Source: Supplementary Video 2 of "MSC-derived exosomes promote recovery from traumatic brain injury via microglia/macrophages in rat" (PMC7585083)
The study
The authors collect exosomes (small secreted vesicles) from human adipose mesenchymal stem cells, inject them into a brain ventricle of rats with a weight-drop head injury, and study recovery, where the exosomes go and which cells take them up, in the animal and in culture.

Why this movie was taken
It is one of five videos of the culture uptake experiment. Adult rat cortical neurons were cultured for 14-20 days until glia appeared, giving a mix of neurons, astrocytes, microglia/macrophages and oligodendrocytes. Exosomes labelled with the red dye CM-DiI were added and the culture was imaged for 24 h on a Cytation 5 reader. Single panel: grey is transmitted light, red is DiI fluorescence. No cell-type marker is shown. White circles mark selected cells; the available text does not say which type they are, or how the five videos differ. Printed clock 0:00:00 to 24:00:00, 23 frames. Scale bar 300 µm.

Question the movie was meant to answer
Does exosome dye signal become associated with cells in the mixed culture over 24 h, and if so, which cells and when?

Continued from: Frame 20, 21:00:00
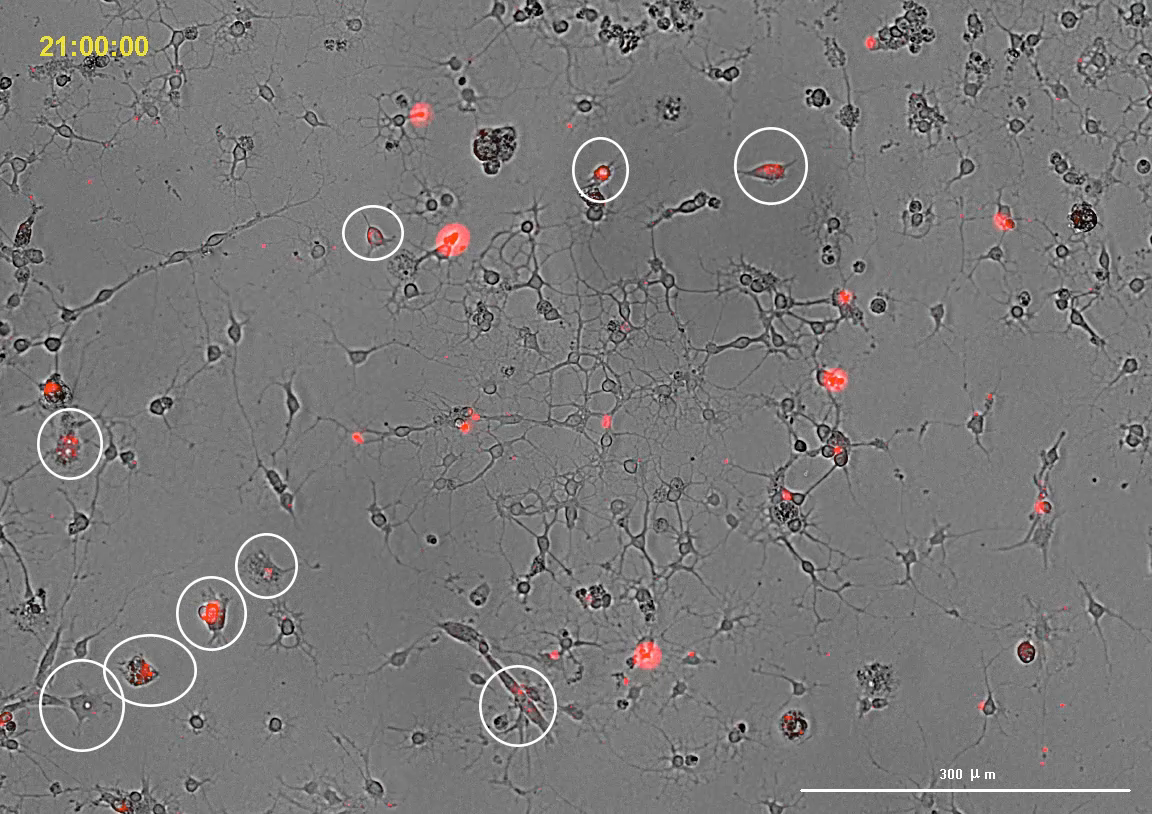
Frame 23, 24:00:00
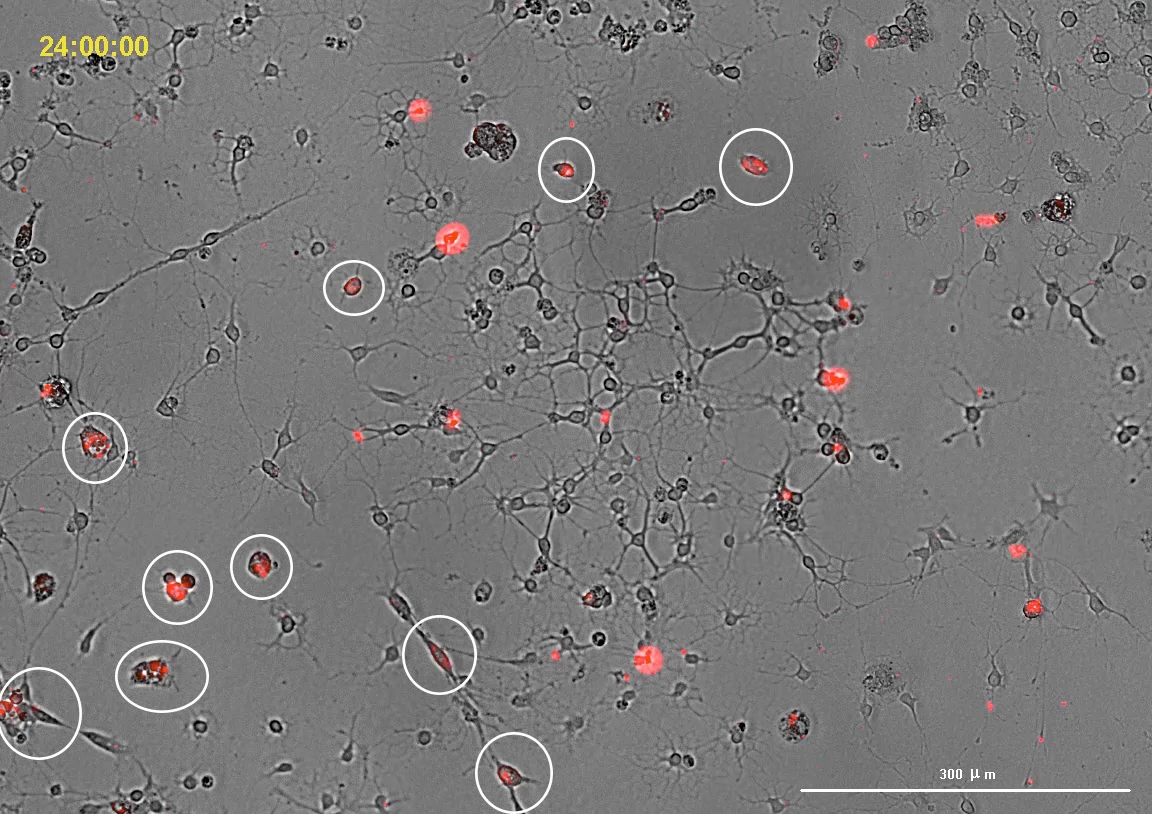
The phagocyte-like cells end the day still loaded with DiI, and most still crawl. At the lower edge, overlapping elongated cells resolve by 23 h into two positive cells, about 120 µm apart at 24 h, so each carries its own dye. The three upper cells shorten with dye over their bodies, one after crawling nearly 60 µm in an hour.

The first positive cell goes from spread to compact and its signal rises about sixfold from 21 h, to well above its own earlier compact states. Thickness alone therefore does not explain the gain, and late uptake is likely. The loaded granular cell beside it rounds up, then spreads again. Its brightest neighbour ends as a smooth core flanked by two round, darker bodies. It may be engulfing dead cells, dividing or blebbing, so death cannot be excluded there.

The ambiguous rounded body travels about 40 µm and brightens more than threefold, further favouring a phagocyte.

Most neuron-like bodies stay negative while deposits persist nearby, including one that small branched cells drag almost 60 µm in an hour without absorbing it. Over 24 h, dye thus associates selectively with mobile, probably microglia/macrophage-like cells from 1-2 h, with others joining later; without markers, identity and intact exosome uptake remain unproven.

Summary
In this mixed cortical culture, mobile, phagocyte-like cells gather DiI-labelled material while most branched, neuron-like cells keep unlabelled bodies. At clock zero the cells that were later circled carry little or no dye. The granular cluster holds a passing focus at 1-2 h; the first lasting label appears between 1 and 2 h, and lower-edge cells follow by 2-3 h. Two upper cells are positive at 5 h, and a third, which had probably divided at 3-4 h, is faintly positive by 8 h. Members of the granular clusters join between about 7 and 14 h, an uncircled granular cell at 11 h, and an uncircled rounded cell is distinct by 17 h. The dye then travels with cells as they crawl, spread, round up and separate, and they remain loaded at 24 h. At 18-21 h a spreading cell reaches a deposit fixed since 7 h, which then disappears. Persistence and this sweep favour internalisation, probably by phagocytosis or macropinocytosis followed by collection in endosomes and lysosomes, but those compartments are not resolved. Compaction concentrates signal, yet some gains outlast or exceed shape changes. Many deposits remain outside cells; a few are dragged by small branched cells without being absorbed.

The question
The movie answers partly. Dye clearly becomes associated with cells: compare circled cells at 0 h with 5, 11, 17 and 24 h. Association starts at 1-2 h and recruits further cells through at least 17 h. Shape and motility suggest microglia/macrophages, but no marker confirms this, and some branched cells also migrate without taking up dye. Most neuron-like bodies stay negative, although low uptake below detection is possible, and astrocytes and oligodendrocytes cannot be scored. The circles follow selected cells, so they give no uptake frequency. Without optical sections, a dye-only control (none is apparent in the companion movies either) or an exosome protein marker, the movie cannot separate intact exosomes from dye aggregates, transferred lipid or engulfed labelled debris. In other cells, lipophilic dye passed to recipients even when vesicles were absent (PMC5699187).

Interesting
1. Loaded cells alternate between spread and compact forms and keep crawling, and one appears to clear a fixed deposit within about two hours. They may be surveying the culture and processing cargo in cycles. The shape changes are clear, their function a guess. Track microglia-reporter cells with a lysosome dye, with and without exosomes.

2. Neighbours within a cluster differ: around 20-21 h, compact bodies hold most of the dye while a flat, star-shaped cell has at most a trace. This could reflect cell type, activation state or access to deposits; thickness contributes. Moderate confidence. Stain the same field for IBA1 and GFAP after confocal imaging, and measure integrated dye per cell.

3. A large deposit that stayed in place for about 12 h moves tens of micrometres per hour once small branched cells attach to it, and it remains a distinct lump at 24 h. The cells may be oligodendrocyte precursors or immature neurons that bind the material but cannot engulf it. The movement is clear, the cell type a guess. Stain for NG2, OLIG2 and doublecortin, and test whether plain beads are dragged in the same way.

